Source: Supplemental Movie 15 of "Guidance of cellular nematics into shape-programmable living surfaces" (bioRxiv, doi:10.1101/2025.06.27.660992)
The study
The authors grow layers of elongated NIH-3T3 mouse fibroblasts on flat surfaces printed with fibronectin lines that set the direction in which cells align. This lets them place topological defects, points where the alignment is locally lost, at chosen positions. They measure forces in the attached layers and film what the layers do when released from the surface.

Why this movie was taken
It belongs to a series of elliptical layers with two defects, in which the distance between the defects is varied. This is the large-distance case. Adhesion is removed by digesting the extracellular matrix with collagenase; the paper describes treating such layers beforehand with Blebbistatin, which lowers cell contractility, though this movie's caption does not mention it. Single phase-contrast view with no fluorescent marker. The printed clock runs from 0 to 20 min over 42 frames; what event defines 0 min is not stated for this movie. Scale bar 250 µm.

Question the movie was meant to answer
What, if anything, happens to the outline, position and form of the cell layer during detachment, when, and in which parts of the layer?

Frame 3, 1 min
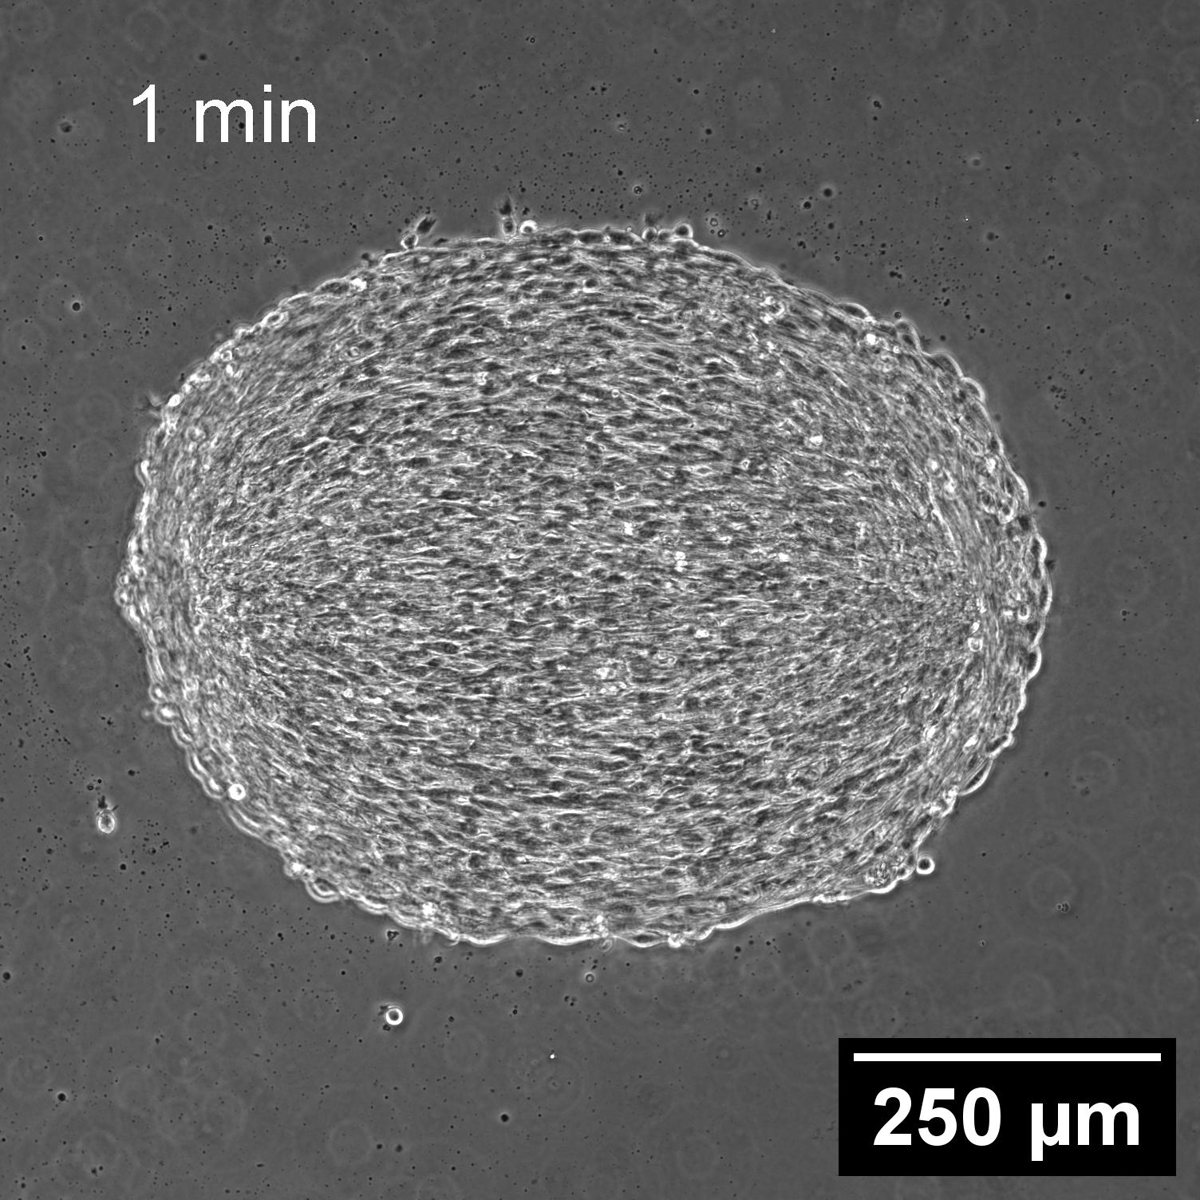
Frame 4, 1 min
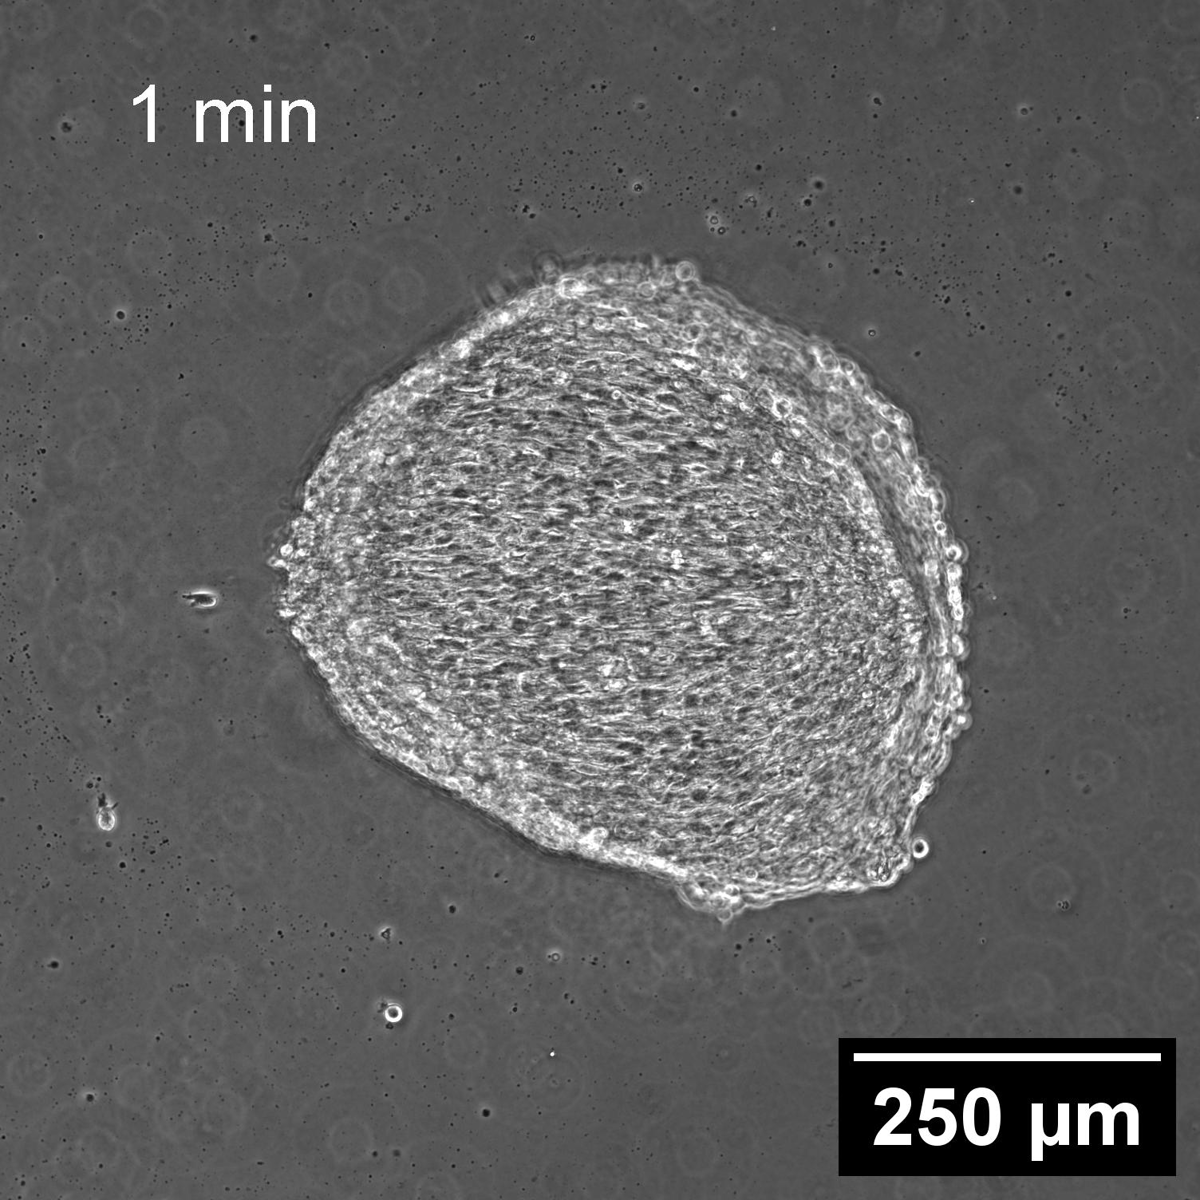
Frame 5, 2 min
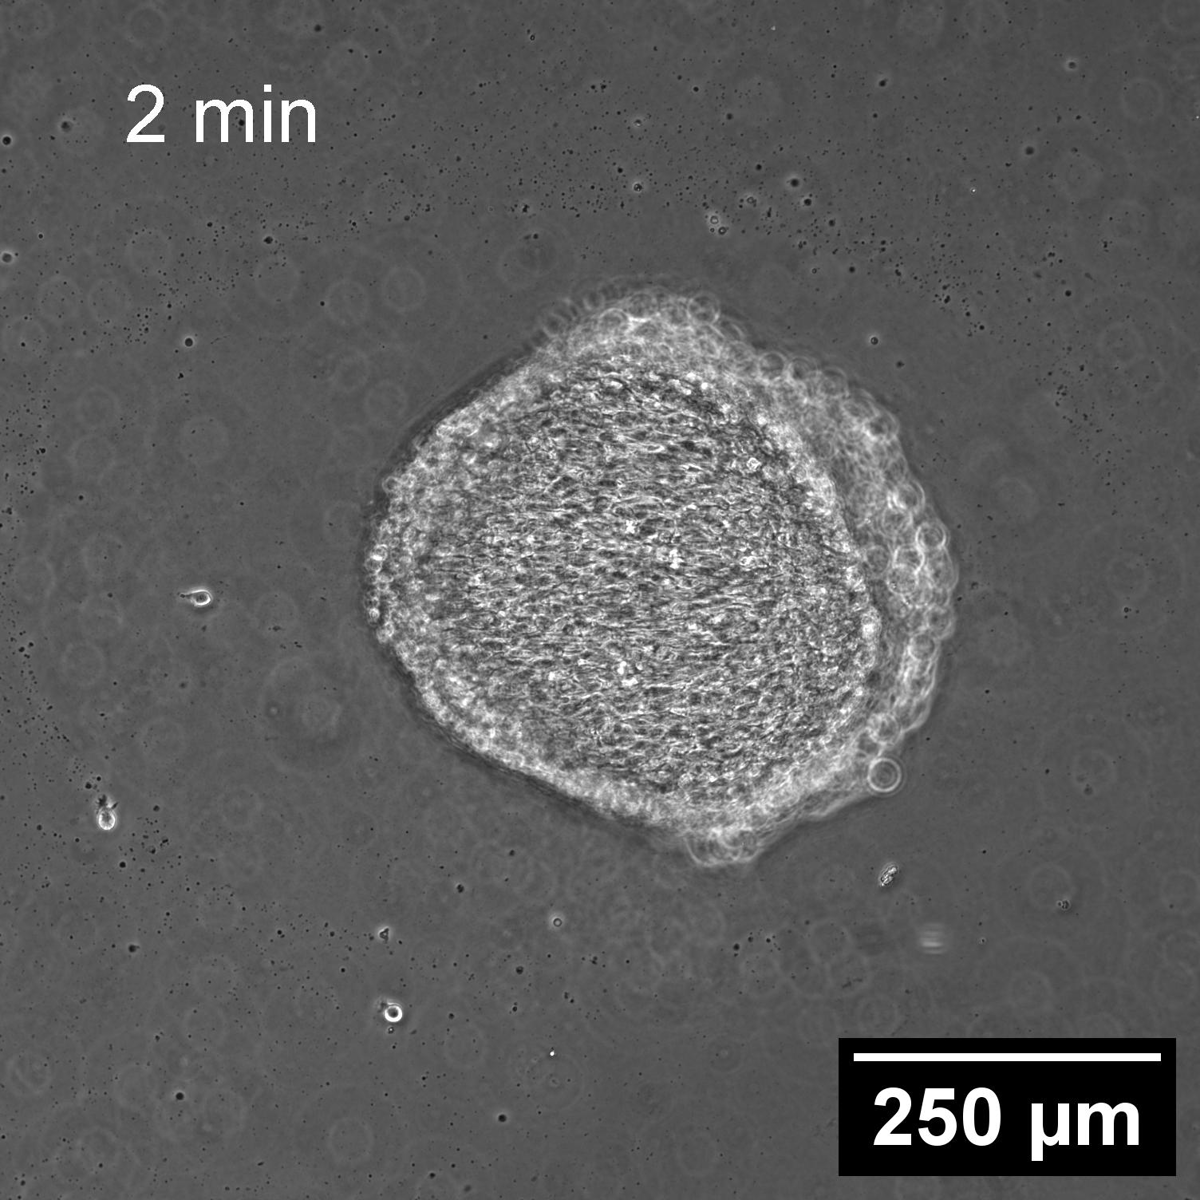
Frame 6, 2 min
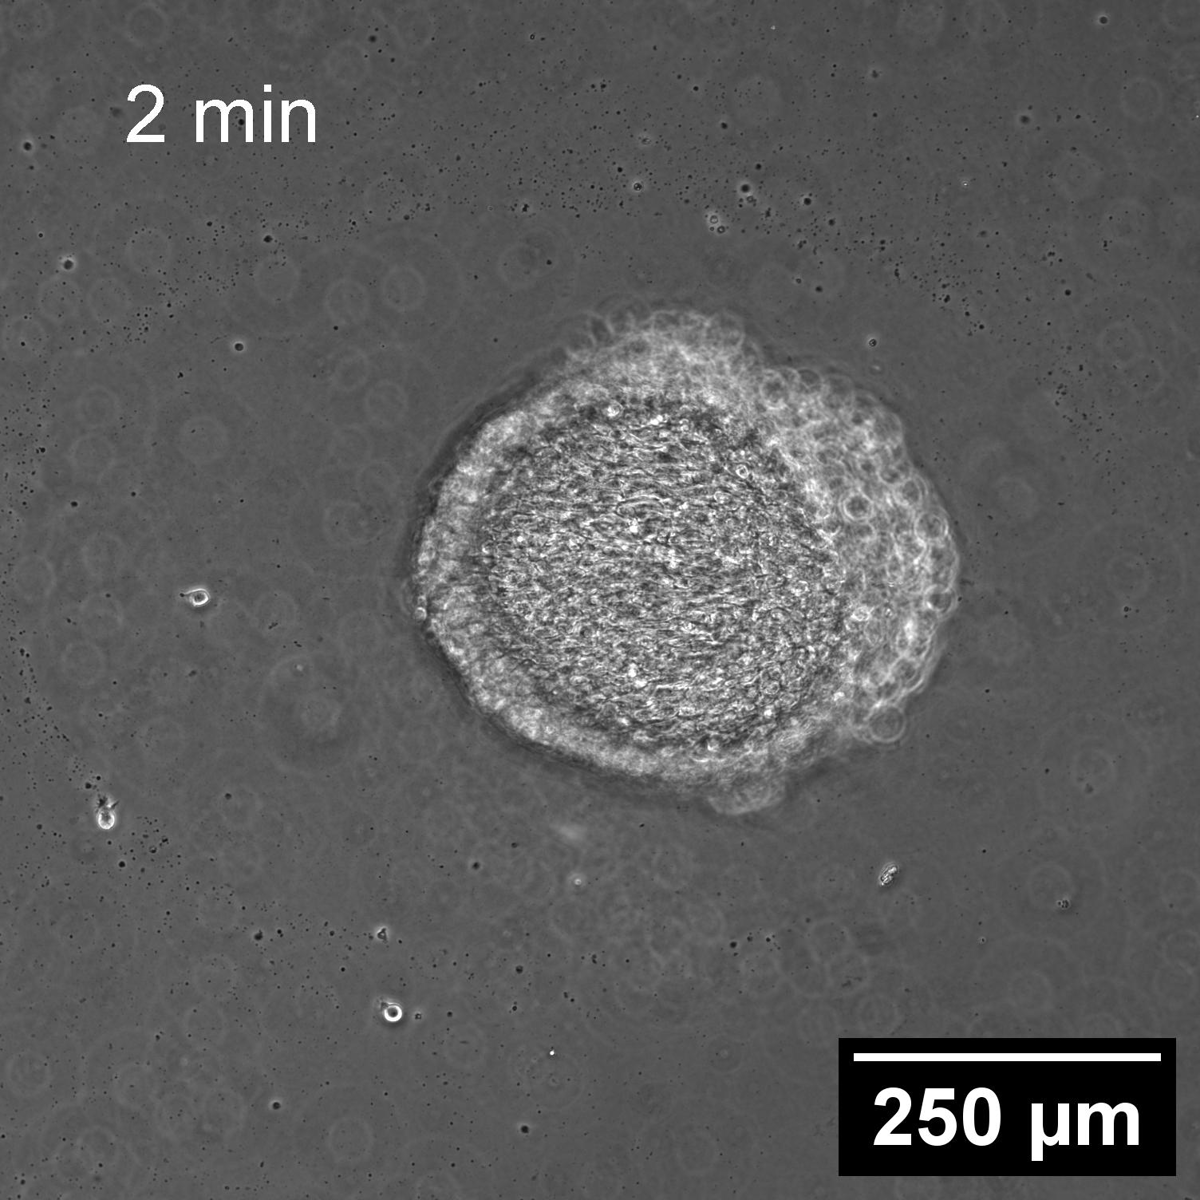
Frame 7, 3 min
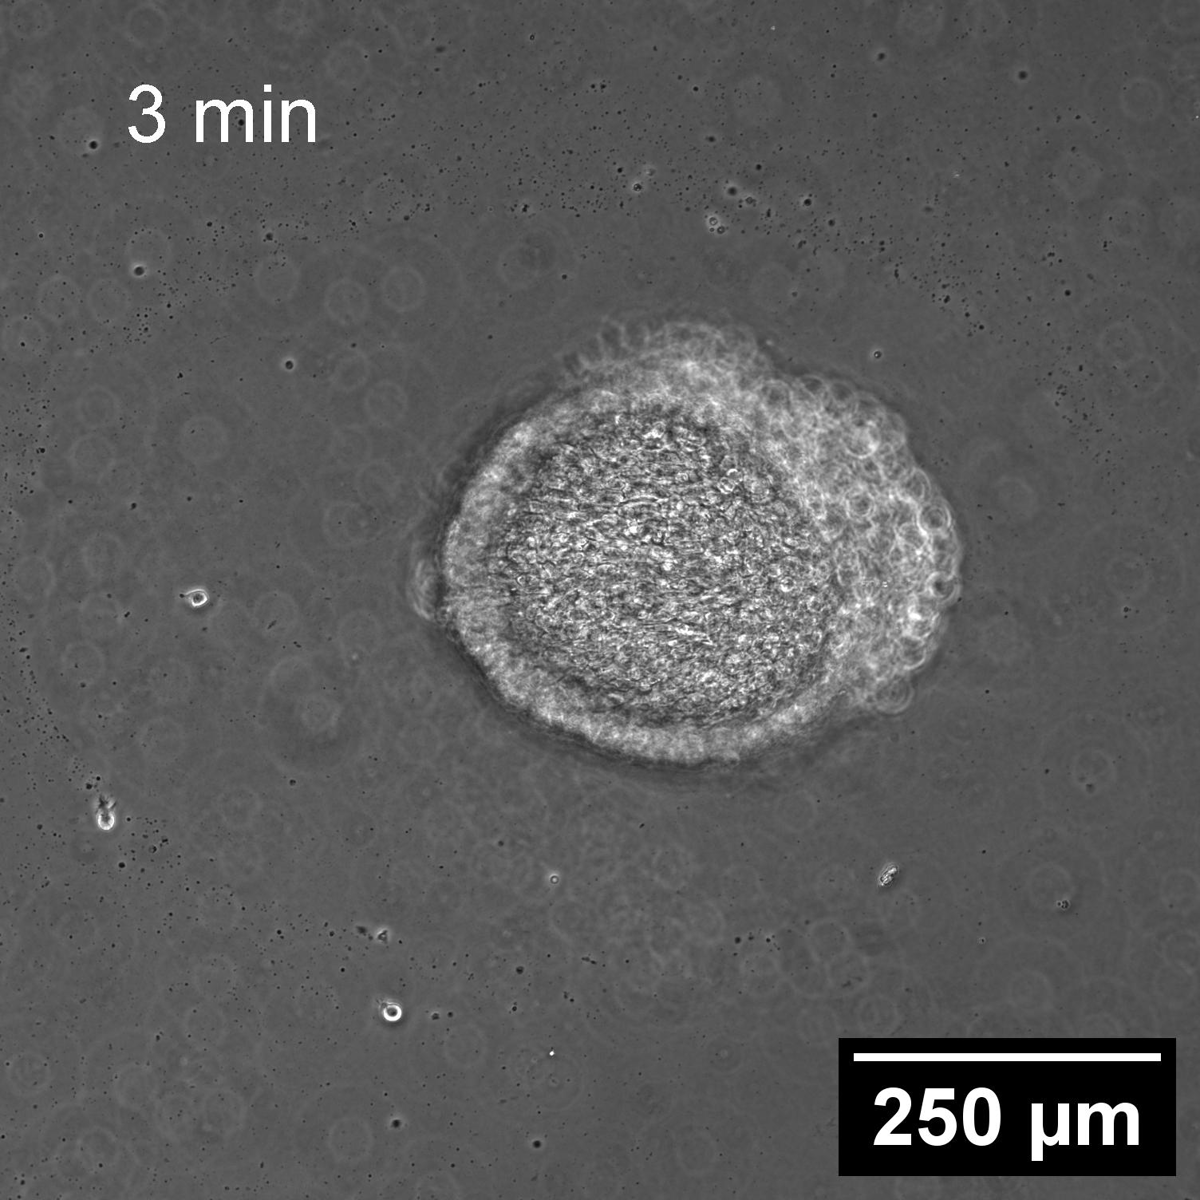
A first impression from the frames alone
Central tissue loses about half its length along the cells with almost no crosswise narrowing. Seen: tracked central features close up to about 60% of their 1 min length by 4 min and to a little under half by 20 min. Crosswise spacing stays within a few percent and opens by 1-2% at the fastest stage. Established: an aligned contractile or prestressed tissue should shorten most along its cells. Inference: such complete directionality is unusual. If cell volume is conserved, the floor must roughly double in thickness. Crosswise stress may be nearly absent, or it may be spent bending the flanks upward.

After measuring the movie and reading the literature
Released cell sheet shortens along its cells, barely across
When this sheet of aligned fibroblasts is freed from its surface, its central floor shrinks to a little over half its length along the cells by 4 minutes while its width across the cells stays the same to within a few percent.

A fibroblast layer on a dish is under tension along its cells. When its attachment is digested, this elliptical layer with two widely spaced defects shrinks and folds up its rim. The question is how the floor between the defects deforms. What is missing comes first: there is no 3D view of this movie, no thickness and no stress after release, so cause is inferred.

The measurement holds. Central tissue falls to 0.57 of its length along the cells by 4 min at a width of 0.998. A second tracker gives the same steps and recovers imposed crosswise changes. By 20 min length is 0.40-0.41 and width 1.00. The width first dips 2%, reopens to about 1.03 and slowly narrows again. The left side shortens more than the centre, and flank blocks narrow 5-9%.

Directional shortening appears in all 5 release movies measured. Constancy of width within about 5% appears in 3 of 5: this one, the large layer (0.60 along, 1.00 across), and a layer with cells turned 90 degrees (0.46, 1.02). The last is the best control, because the contraction axis turned with the cells, but it is a single movie. Two movies disagree: the short-distance layer narrows by 9%, and in Movie 9 nuclei widen by about 20% while phase contrast shows 0-4%. These sheets are several cells thick (Fig. S6), so layers at different depths may move differently.

Release of uniaxial tension along the cells, the paper's own view, explains the direction. It does not by itself explain constant width: the paper's local equations give 11% widening at this contraction (my calculation). Either the sheet couples length to width very little, or widening is cancelled by weak crosswise contraction, volume loss or confinement. A single focal plane cannot separate these. Gross tilt is unlikely, since it would need about 55 degrees in a floor that stays in focus; fine wrinkling is possible. Doubling of thickness is untested.

The paper reports contraction along the defect axis and a fall in central cell anisotropy (Fig. S8), but no crosswise strain in what I read. The nearest known paper, Endresen et al. (PMC13274700), shows stronger contraction along than across in released NIH-3T3 sheets, with width nearly halved. What is left as new is a local, time-resolved number: kept width in three layers. It refines a known effect; a general material constant is not supported. Labelled nuclei tracked in 3D through release would decide it.

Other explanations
(a) Tracking artefact from streaky texture: under 3%; two trackers, synthetic warps, several window sizes and the rotated layer argue against it. (b) Mostly projection of tilted or wrinkled floor: about 10%; needs 55 degrees of mean tilt to give 0.57, whereas the floor stays in focus without visible folds in f5-f8 and Movie 9 nuclei stay in the z=0 plane. Fine wrinkles or overlapping layers remain possible. The sheet is multilayered, about 25 micrometres at the centre (Fig. S6), so one focal plane may not represent all layers; the Movie 9 channel disagreement fits that. (c) True crosswise contraction offset by widening: about 45% as a contributor; flank blocks and Movie 13 narrow. (d) Cell volume loss instead of thickening: possible; PMC13274700 cites up to 40% loss in rounding cells. (e) Ellipse outline, drift or camera direction sets the axis: rejected by Movie 19 (n=1).

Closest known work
Nearest: PMC13274700 (opened; Endresen et al., Adv Mater 2026; NIH-3T3 sheets on striped PDMS). Same: released sheets contract most along the cells. Differs: outer dimensions of fully peeled sheets, contraction 0.70 along and 0.49 across, 2D Poisson ratio -0.58, and it calls the source preprint consistent. New here: time-resolved tracking inside the floor, where width is kept within a few percent in this movie and 2 of 4 others. Source preprint (opened) reports direction only. Huang et al., cited there, was searched for, not found and not read. Other hits not opened.

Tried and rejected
Drift and repeated frames, streak bias, ellipse axis. First Movie 9 width of 0.84 came from one poor step (match 0.36); retracking that step gave 0.992. I first put the nuclear widening in Movie 9 (1.13-1.20) down to the curved rim; a small central window still gives 1.19 across and 0.79 along for f5-f11 at matches 0.79-0.88, so that excuse is withdrawn. Phase windows in the same test give 1.01 and 0.96 across, and the smallest fails (0.72). Movie 13 after f7 lost tracking. Nuclear intensity as a thickness proxy is inconclusive.

